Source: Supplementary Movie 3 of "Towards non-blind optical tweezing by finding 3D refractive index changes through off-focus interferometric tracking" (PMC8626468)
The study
The authors want to hold and orient large biological specimens for 3D microscopy with light alone, without gel or coverslip mounting. They use holographic optical tweezers (1.06 µm laser, spatial light modulator) and develop a way to sense refractive index changes at each laser focus.

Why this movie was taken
It is an initial test of "blind" trapping, in which trap positions are set without knowing where the object is best gripped. A cluster of unlabelled RH30 human rhabdomyosarcoma cells, about 70 µm across and grown in a hanging drop, is filmed in brightfield. Three point traps are moved across a spherical surface, with the aim of turning the cluster about the x-axis, which lies in the image plane (vertical in the frames). Red cross: xy position of the intended rotation centre. Green crosses: trap centres, with marker size proportional to axial position. Single panel; printed x and y axes, presumably in µm. No clock is printed and the frame interval is not stated.

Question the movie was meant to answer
How does a large cell cluster respond to three moving optical traps placed blindly?

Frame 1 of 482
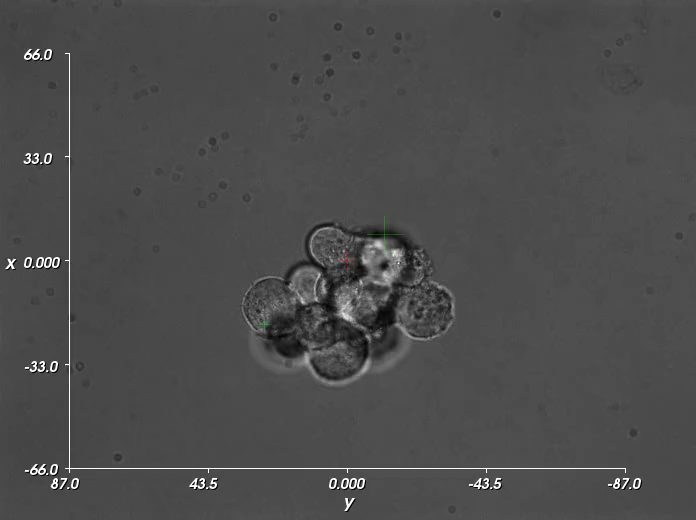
This is a loose aggregate of a dozen or so visible RH30 rhabdomyosarcoma cells, suspended in medium with nothing to spread on. Each cell stays round, about 12 to 19 µm across, probably because cortical actomyosin tension outweighs adhesion. The deep clefts between neighbours and bulging outer cells suggest limited contacts, unlike a compacted spheroid; in related muscle stem cells, anchorage to the muscle fibre depends on cadherin-catenin contacts (PMC11057819). Unlabelled cytoplasm and organelles give contrast because their refractive index exceeds that of the medium, and this same mismatch lets a laser focus pull on them. Grip should therefore vary with where a focus falls: a cell edge, a granule, a cleft or empty medium.

The experiment asks whether three blindly moved foci can turn the whole aggregate, which requires contacts strong enough to transmit force between cells and torque large enough to overcome viscous drag. At the start most outer cells have smooth outlines and granular interiors, but the flank cell on the upper trap's side has a slightly scalloped edge with dark inclusions, and a small rough body, possibly a blebbing or dying cell or debris, lies between it and that trap. Blurred cells beneath the sharp ones show a multilayered cluster. One trap lies at its upper margin and another inside a flank cell; I cannot make out the third. Most of the cell mass sits below the intended rotation centre, so the grip begins uneven. A single frame cannot show whether any cell is held.

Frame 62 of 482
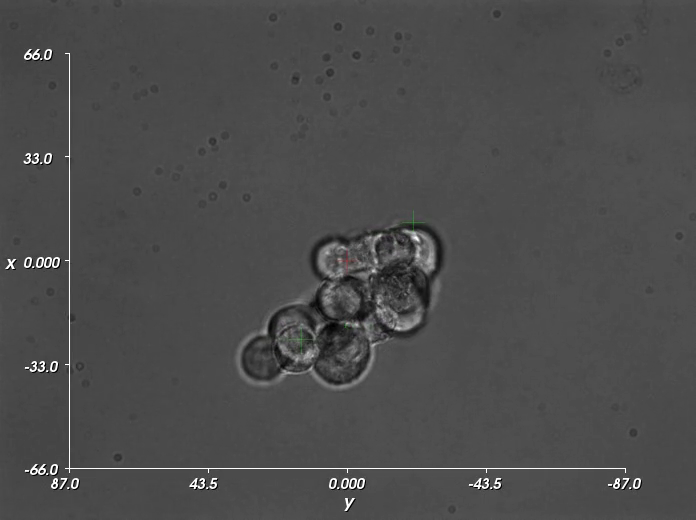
The aggregate is turning, so blind foci gripped well enough to overcome drag, but the turn combines rotation in depth with a tilt in the image plane. The granular outer cell on one flank loses focus and slides behind its neighbours, while on the other flank the sharp cell shifts inward and the blurred cell beneath it swings out to become the outermost. The two flanks also move about 7 µm in opposite directions along the intended axis, and the aggregate now lies diagonally. The upper and flank foci themselves move about 4 and 5 µm along the axis in the same opposite senses, so much of this tilt is probably driven rather than slippage. The cell nearest the intended rotation centre moves least.

Most traceable neighbours stay attached and rounded, so their contacts, probably adhesive and backed by cortical tension, pass the force on to cells that no focus touches. The coordinated exchange of depth favours rotation of the whole cluster over cells crawling or rearranging, although slight slippage could be hidden by overlap. Motion is steady except for one small jolt about midway.

The third trap can now be made out, faintly, among the lower cells, moving opposite to the other two. The flank trap lies within overlapping cells, but the upper one sits at the aggregate's very edge, where its grip may be weaker.

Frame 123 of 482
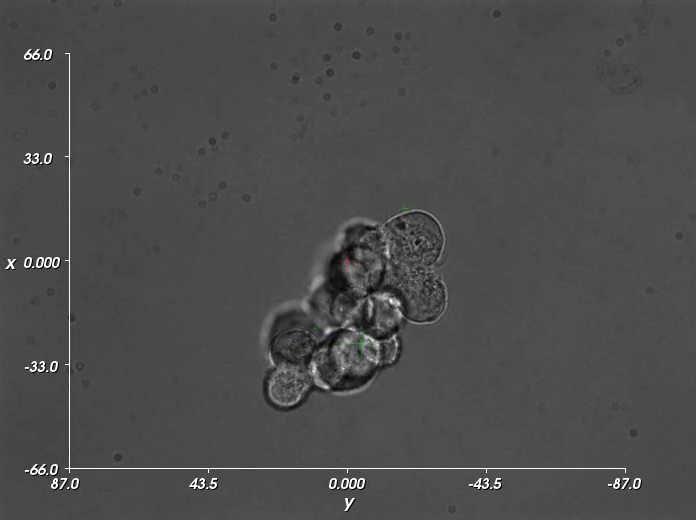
The aggregate keeps turning smoothly, still not purely about the intended axis. Its outer cells on opposite flanks cross focus in opposite directions: the small cell hanging from one flank goes from dark-centred to bright-centred, while the two large cells on the other go from bright-centred to grey. This opposite inversion means one side rises as the other sinks. The upper trap's marker shrinks meanwhile, consistent with that flank being moved in depth.

No lurch interrupts the interval; typical cells shift only about 0.1 to 0.3 µm per frame. The small flank cell drifts continuously, moving about 9 µm along the axis and then increasingly inward, so the cluster is tilting as well, by something over 10°. The upper focus also moves about 4.5 µm along the axis, so part of that tilt is probably imposed by the trap paths. The lower trap travels about 20 µm, passing from the flank cell into the large central lower cells, which themselves move only about 7 µm in projection. That focus therefore slides across cells instead of carrying one, and its pull is probably spread over several.

Contacts survive with no cell lost, and the large cells keep smooth outlines with granular cytoplasm, probably organelles and droplets.

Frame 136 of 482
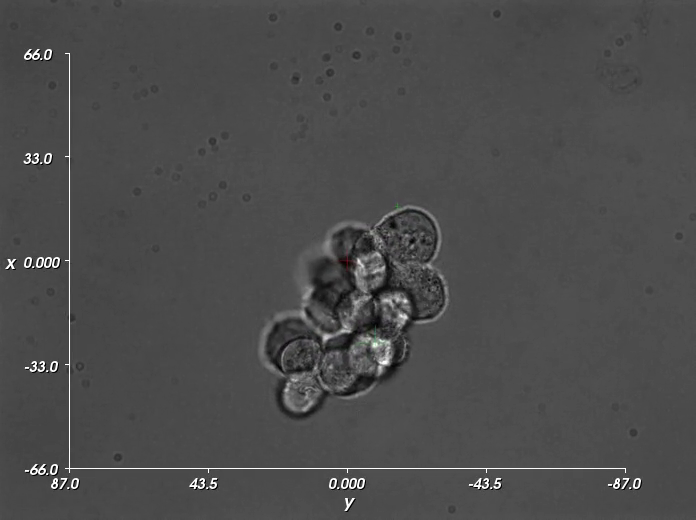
The aggregate goes on turning smoothly apart from one slight jolt early on. Both flanks draw in toward the axis: the small outer cell moves about 4 µm inward, the upper large cell about 2 to 2.5 µm the other way. Meanwhile the bright central cells slide toward the large pair, following the lower trap. Opposite motion of layers at different depths is what near-rigid rotation predicts; independent migration is unlikely to coordinate it.

Cells that had overlapped beside the rotation centre and in the lower group now separate in projection, so the apparent narrowing beside the centre is probably parallax rather than squeezing. The large pair's rims thicken and its dark inclusions, perhaps droplets or vacuoles, stand out differently as focus cuts new levels.

The upper large cell keeps pace with the trap at its margin, suggesting some hold there, though its neighbours could be carrying it. The small cell also drifts about 2 µm along the axis, so off-axis motion persists. No contact visibly breaks.

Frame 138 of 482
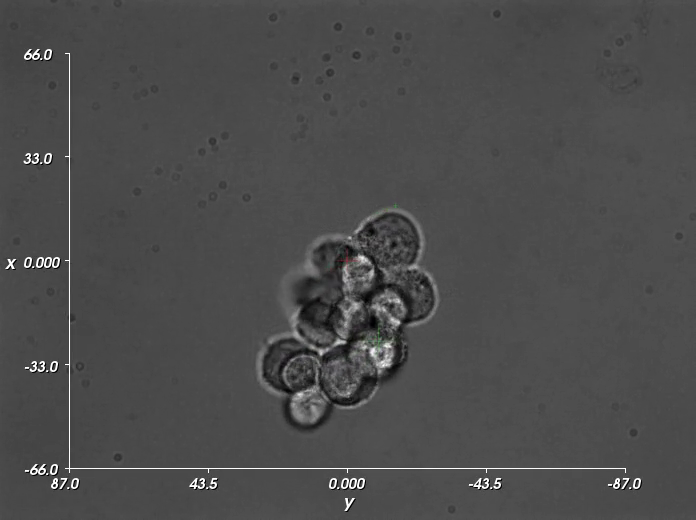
The aggregate makes its first large lurch, twisting mainly in the image plane rather than about the intended axis. The large upper cell swings 6 to 7 µm across, the far-flank cells move 4 to 6 µm along the axis away from the rotation centre, and the small hanging cell shifts obliquely. Together these displacements suggest a turn of roughly 8 to 9° about the viewing axis, plus some drift. Cells beside the lower trap move least, so that focus probably acts as a pivot.

The twist is slightly faster in its second half, while the foci move less than about 1 µm. This suggests that strain or an unbalanced optical force was released by a change in grip; other non-spherical particles in simple traps can likewise turn unstably toward preferred orientations (PMC5458125). The upper cell slides past its trap, which now sits just outside its margin: either it slipped free or was pulled toward a new equilibrium.

Neighbours keep their contacts and rounded shapes, so the aggregate still transmits force nearly as one body; active crawling is unlikely to produce such coordinated motion.

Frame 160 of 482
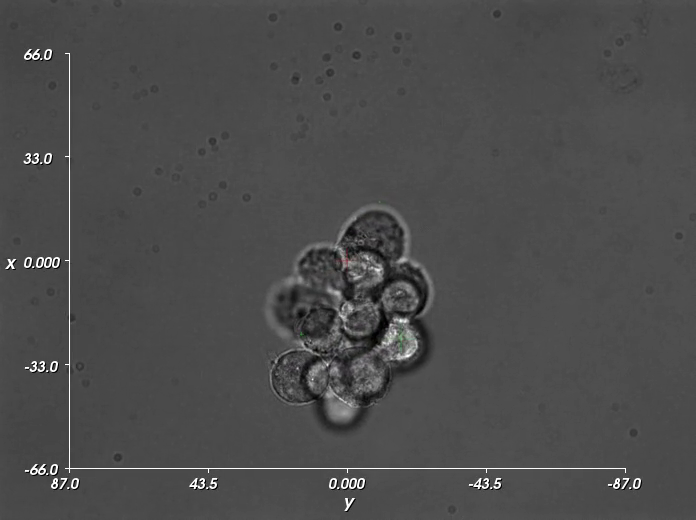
The aggregate settles into steady, near-rigid turning after the twist. The bright cell beside the lower trap shifts a few µm along the axis early on until the focus lies near its middle, then follows it sideways. That cell has probably been drawn into the focus by its refractive index, becoming a firmer handle. Meanwhile the upper large cell moves about 5 µm the opposite way, keeping pace with the trap just outside its margin. It therefore probably did not slip completely free, though its neighbours may be carrying it.

The hanging cell swings about 10 µm inward and loses focus, while the blurred flank cells sharpen, so rotation in depth continues. The in-plane turn also persists in the same sense: the aggregate's long axis swings, in projection, about 15° closer to the intended axis.

The third trap reappears at the margin of a flank cell. Clefts widen in projection as overlapping cells separate, but no contact visibly breaks, so adhesion still carries the load.

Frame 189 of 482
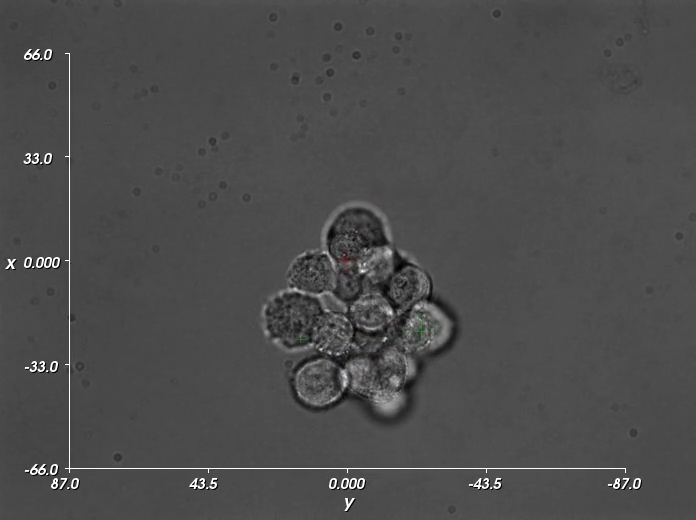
The aggregate keeps turning steadily as nearly one body, with a strong rotation about the viewing axis added to its turn in depth. The upper large cell moves about 6 µm one way while the lower cells move 7 µm or more the other. One flank rises along the axis by about 4 µm as the opposite flank falls by about 3 µm, which fits an in-plane turn of roughly 10 to 15°.

The granular cell at the strongest marker moves about 7 to 8 µm with its focus, supporting the view that it is a firm handle. That focus also travels about 2 µm along the axis while the opposite flank focus moves about 1.5 µm the other way. The foci thus follow inclined paths that would themselves tilt the cluster by about 6° here, so trap motion probably drives part of the off-axis turn; slips need not explain it.

The opposite flank cells sharpen as their depth changes, and the deepest-looking blurred cell sweeps about 15 µm. The held cell's pointed outer edge is probably a second cell emerging behind it, though stretching is possible. Contacts hold.

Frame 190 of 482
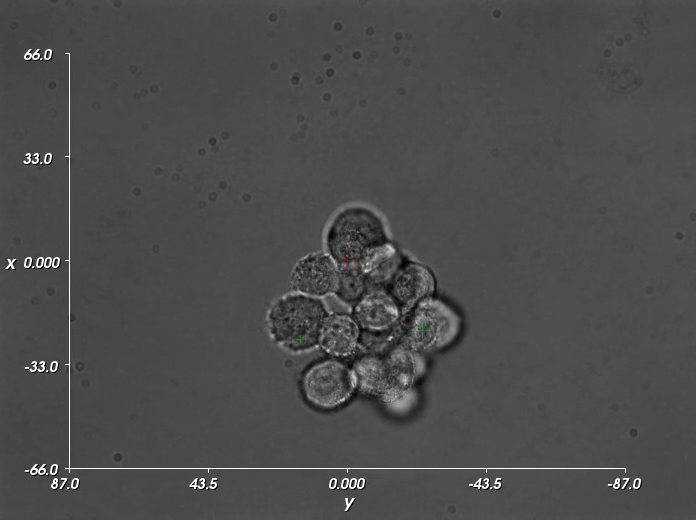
The aggregate lurches again within a single frame, turning roughly 3° about the viewing axis in the same sense as before. The lowest cells swing about 3 to 4 µm sideways, one flank drops by about 1 µm, the opposite flank rises slightly, and the uppermost cell hardly moves. The pivot therefore now lies near the top of the cluster. The upper trap's marker is too small to see, but its smooth path places it at the uppermost cell's outer margin, so that focus may be what steadies the pivot.

The visible foci advance less than about 1 µm, while the granular cell I called a firm handle slides some 2 to 3 µm outward past its focus, so that hold is weaker than I thought. Most likely strain or optical torque built up until this focus slipped to a new refractive-index feature. A change of grip at the hidden focus could also contribute.

Neighbours keep their spacing and rounded outlines, so their contacts carry the sudden load. Such a fast, shared jump is unlikely to be active crawling.

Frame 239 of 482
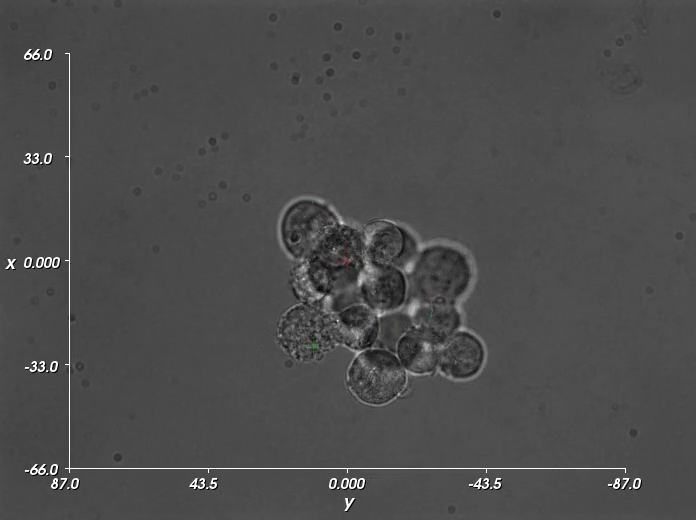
The aggregate first turns steadily in depth, then lurches again as its grip becomes lopsided. During the steady phase the outer cell beside the fading trap goes from bright-centred to sharp, and the deepest cell on that side slides about 14 µm outward and sharpens, so this flank is moving through focus.

In the last five frames or so, the whole body swings roughly 10° about the viewing axis. That flank moves about 8 µm along the axis and turns dark with bright halos, while its trap moves less than about 1 µm and ends inside a different cell. This focus has probably lost its hold. The granular cell at the opposite trap stays sharp and follows its focus, making it the new pivot. The uppermost cell slides about 5 µm beneath the upper focus, just visible at its margin, so lateral hold is weak there too. Stored strain or an unbalanced optical force probably drove the swing.

Cells far from the pivot turn through similar angles, so contacts still transmit force. Cells and gaps newly exposed near the rotation centre fit tilting better than detachment, though small slips may be hidden.

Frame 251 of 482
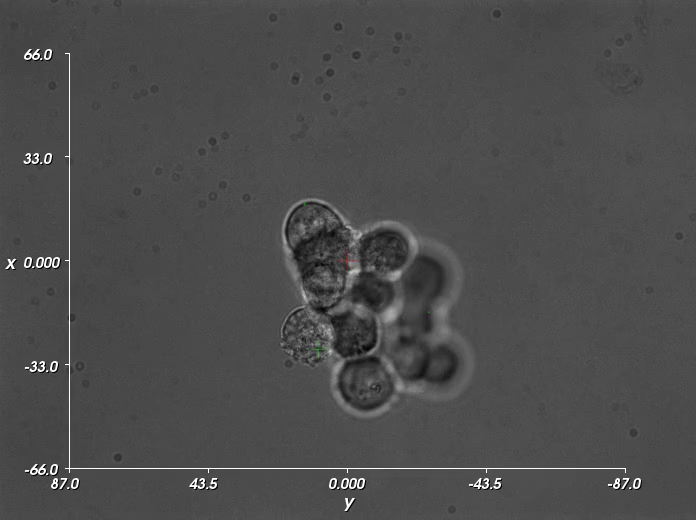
The aggregate tips about the flank that contains the granular cell, and this turn is closer to the intended rotation. The granular cell and the uppermost cell each move less than about 1 µm, so this side acts as a hinge. The far-flank cells swing 5 to 6 µm inward and blur into dark discs with wide halos, as expected if that side leaves the focal plane. Tilting proceeds throughout, quickest near mid-interval.

The third trap is faintly visible at the uppermost cell's margin, so two foci probably steady the hinge. The far-flank trap moves under 1 µm laterally while its cells slide past, supporting weak lateral grip there; its axial pull could still contribute.

Cells near the rotation centre shift oppositely, one about 6 µm outward and another about 3 µm inward, opening a gap that fits parallax between depths. Vacuole-like inclusions sharpen in the lowest cell as focus cuts a new level. The granular cell's rough outline, partly smoother now, may be surface granules or small blebs. No contact visibly breaks.

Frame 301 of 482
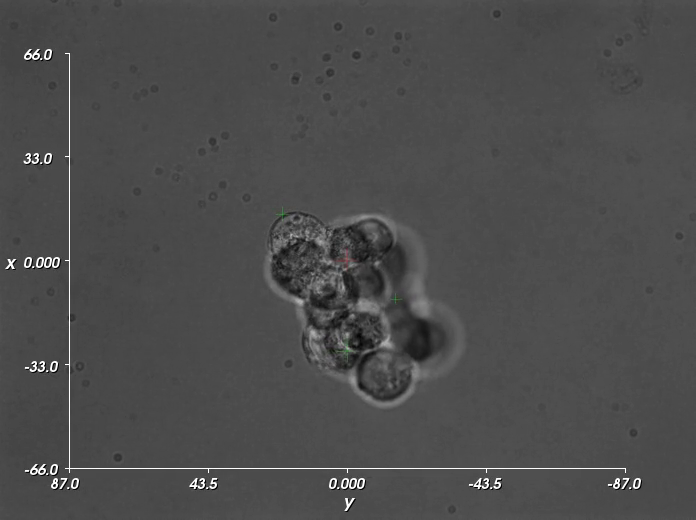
The aggregate returns to smooth, near-rigid turning, with no lurch this time. The hinge on the granular cell's flank was temporary: the uppermost cell now moves about 5 µm one way, while the granular and lowest cells move about 6 to 7 µm the other. The far flank rises along the axis as the opposite flank falls, so the body turns roughly 14° about the viewing axis. Depth rotation continues too, since the blurred far-flank cells slide inward behind their neighbours.

Two foci probably drive the in-plane part, because the end cells follow the upper and lower traps with a lag. The upper focus ends just outside its cell's margin and the lower one near an overlap between cells, so both holds remain loose. The far-flank focus travels about 11 µm inward, mostly over blurred cells.

The cleft beside the rotation centre closes in projection, and an apparently single cell there resolves into two, supporting parallax rather than detachment. The lowest cell's vacuole-like inclusions fade as its depth changes. Contacts still appear to carry the load.

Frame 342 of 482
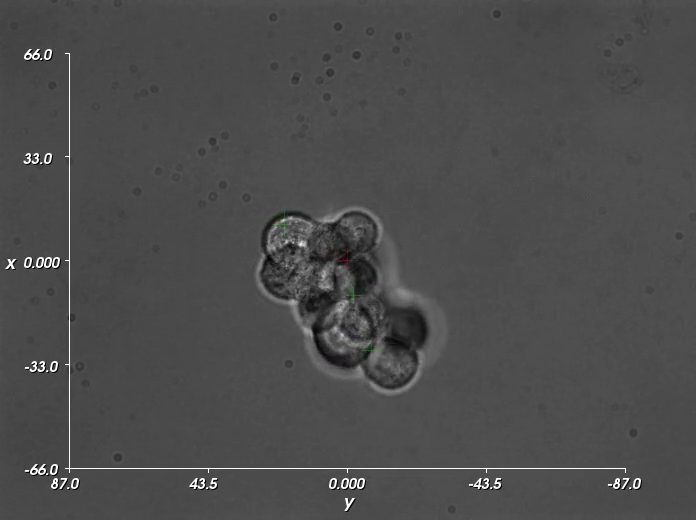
The aggregate moves in two phases: a long, slow turn, then a sudden slip that begins in the last few frames. In the slow phase the lowest cell drifts about 4 µm sideways and 2 µm along the axis, continuing the in-plane turn in the same sense. Depth changes gradually too, as the large upper cell and a lower cell gain bright centres with thick dark rims, and the blurred far-flank cell slides about 5 µm inward while its edge sharpens.

Then the whole body starts to slide, moving about 2 µm sideways and 1.5 µm along the axis over three frames, most of it in the last, while the foci advance about 1 µm or less. The upper cell is drawn over its focus, which now lies a little inside the margin instead of on it, so this focus was probably gaining grip. The far-flank focus has moved some 13 µm inward onto the central cells and could also have gripped there. The lower focus ends near a cleft, a less certain hold.

Central cells separate in projection as layers shift, yet neighbours stay joined, so contacts still appear to carry the load.

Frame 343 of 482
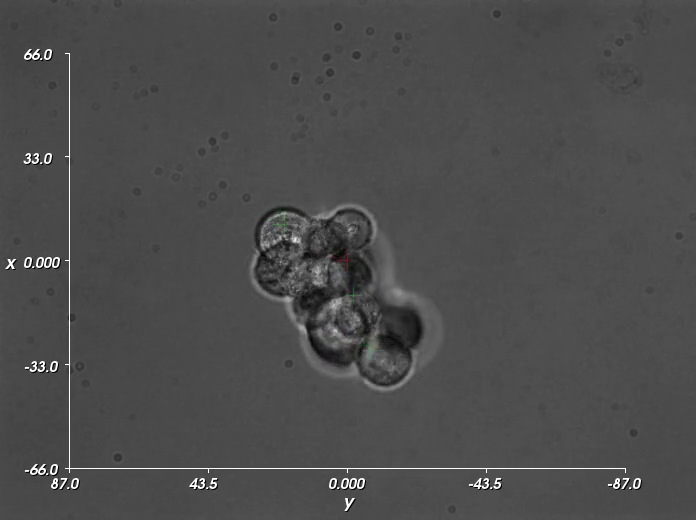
The aggregate is in the middle of the slide that began just before, and this frame is its fastest step: it mostly shifts sideways as a body instead of twisting. Cells at the top, on the far flank and at the lower end all move about 1 to 2 µm the same way and most rise about 1 µm along the axis, with almost no relative rotation. Stationary background specks argue against a jump of the whole image.

The visible foci move less than about 1 µm while the cells slide onto them. The upper focus now lies near the upper cell's midline, and the lower one, previously beside a cleft, overlaps the lowest cell's edge. Cells were therefore probably drawn by their higher refractive index toward a new balance between foci, so the upper hold is still changing.

An inclusion sharpens in the cell beside the uppermost one, suggesting a small accompanying depth change. Neighbours keep their spacing, so contacts still transmit the load; active crawling is unlikely to produce this shared jump.

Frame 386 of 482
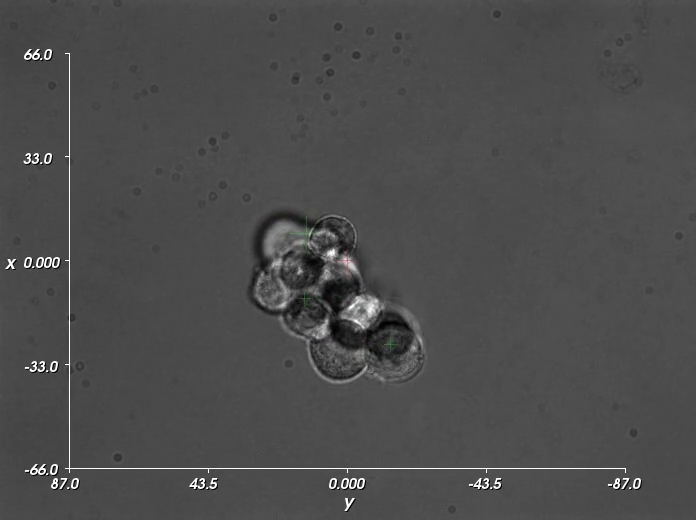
The sideways slide runs on for another frame or so, and the aggregate then turns mainly in depth, quickly over roughly the first third of the interval and slowly after that. Its flanks trade focal levels: the large upper cell goes from granular to a smooth pale disc with a thick dark rim, while the blurred far-flank cell sharpens and loses its wide halo. The cell at the top shifts about 5 to 6 µm one way as a bright central cell slides a similar distance the other, which fits layers at different depths turning together.

The far-flank cell moves to meet the lower focus and then stays centred on it, so its refractive index has probably drawn it in as a handle. The faster turn ends about when this happens, perhaps because the forces rebalanced. The upper focus slides to its cell's inner margin with the cell barely following, so lateral hold there is weak, although its growing marker suggests an axial pull. The third focus passes over central cells without dragging them along.

No contact visibly breaks; the lowest two cells overlap more, probably in projection.

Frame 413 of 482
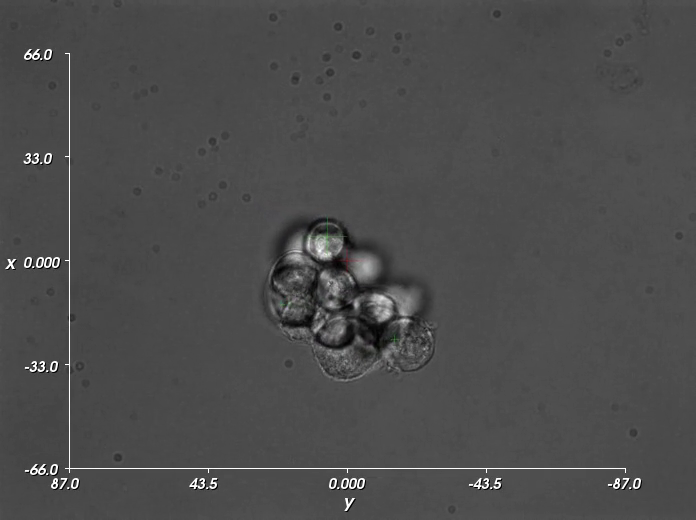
The aggregate turns smoothly in depth, with no lurch, and this motion resembles the intended rotation. Two blurred, bright cells emerge on the far flank as central neighbours cross the opposite way, as expected when layers at different depths turn together. On the opposite flank, the outermost cell slides inward while two central cells come to lie within one larger outline, probably overlap rather than fusion.

The small top cell shifts 2 to 3 µm toward the advancing upper focus, stopping about when the focus reaches its interior. Its refractive index has probably drawn it in, although the body's rotation could contribute.

The lower focus had covered two overlapping cells; as they separate, the granular one slides about 4 to 5 µm outward and the focus ends at its inner margin. My earlier call of a centred handle was therefore too firm.

That cell's outer edge sharpens into small projections, possibly blebs or attached debris. No contact visibly breaks.

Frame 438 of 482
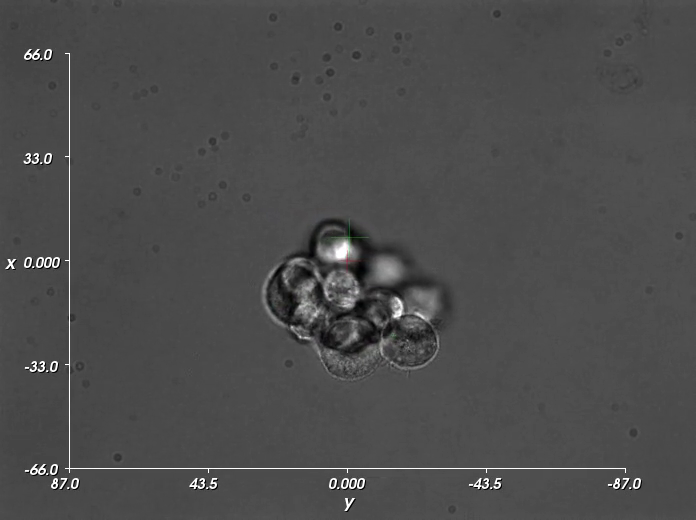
The aggregate keeps turning smoothly in depth, with layers moving at different speeds as expected of a nearly rigid body. The two blurred far-flank cells slide about 6 to 7 µm outward, while the granular cell beside them shifts less than about 1 µm, so it probably lies near the depth of the actual rotation axis.

The upper focus advances nearly 7 µm, but its cell hardly moves at first, then follows by only 2 to 3 µm and ends with the focus at its margin. The lateral hold I inferred there was therefore weak. That cell's intensely bright interior fits its acting as a small lens as it leaves focus. The lower focus remains at the granular cell's inner margin.

One of the two cells inside the larger flank outline now protrudes past it, supporting overlap rather than fusion. The granular cell's projections disappear late as its rim becomes smooth, probably a change of focal level, though bleb retraction is possible. No contact visibly breaks.

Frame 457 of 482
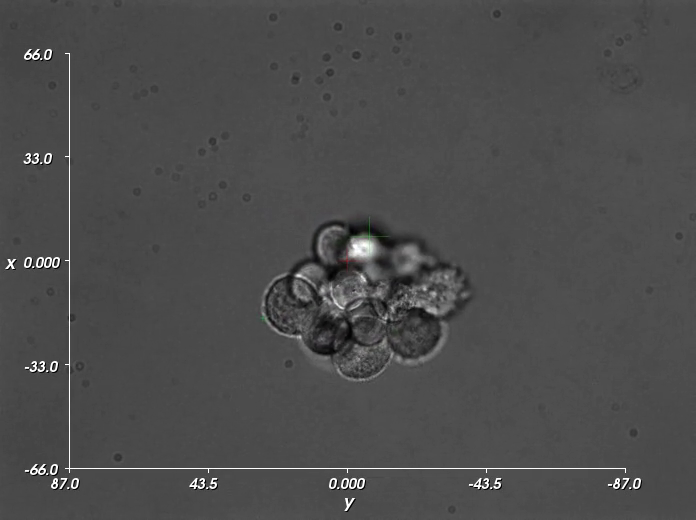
The aggregate turns both in depth and about the viewing axis, smoothly and without an abrupt lurch. The flank pinned by the third trap's reappearing marker drops about 4 µm along the axis, while the opposite flank rises 2 to 3 µm. The trap stays at its cell's outer edge and travels with it, so it may be driving the in-plane part.

The far-flank cells slide about 6 µm outward. One sharpens into a rough, lobed cell unlike its smooth-rimmed neighbours, possibly blebbing or dying, or carrying debris; its roughness emerges as it nears focus, so it need not be new. The granular cell beside it moves only about 2 µm but loses its crisp rim, leaving focus as its trap marker fades.

The bright interior I took for the upper cell's lens effect is probably a second cell: it moves about 7 µm with the upper focus, while that rim stays put. The lower central cells also separate in projection, yet no contact visibly breaks.

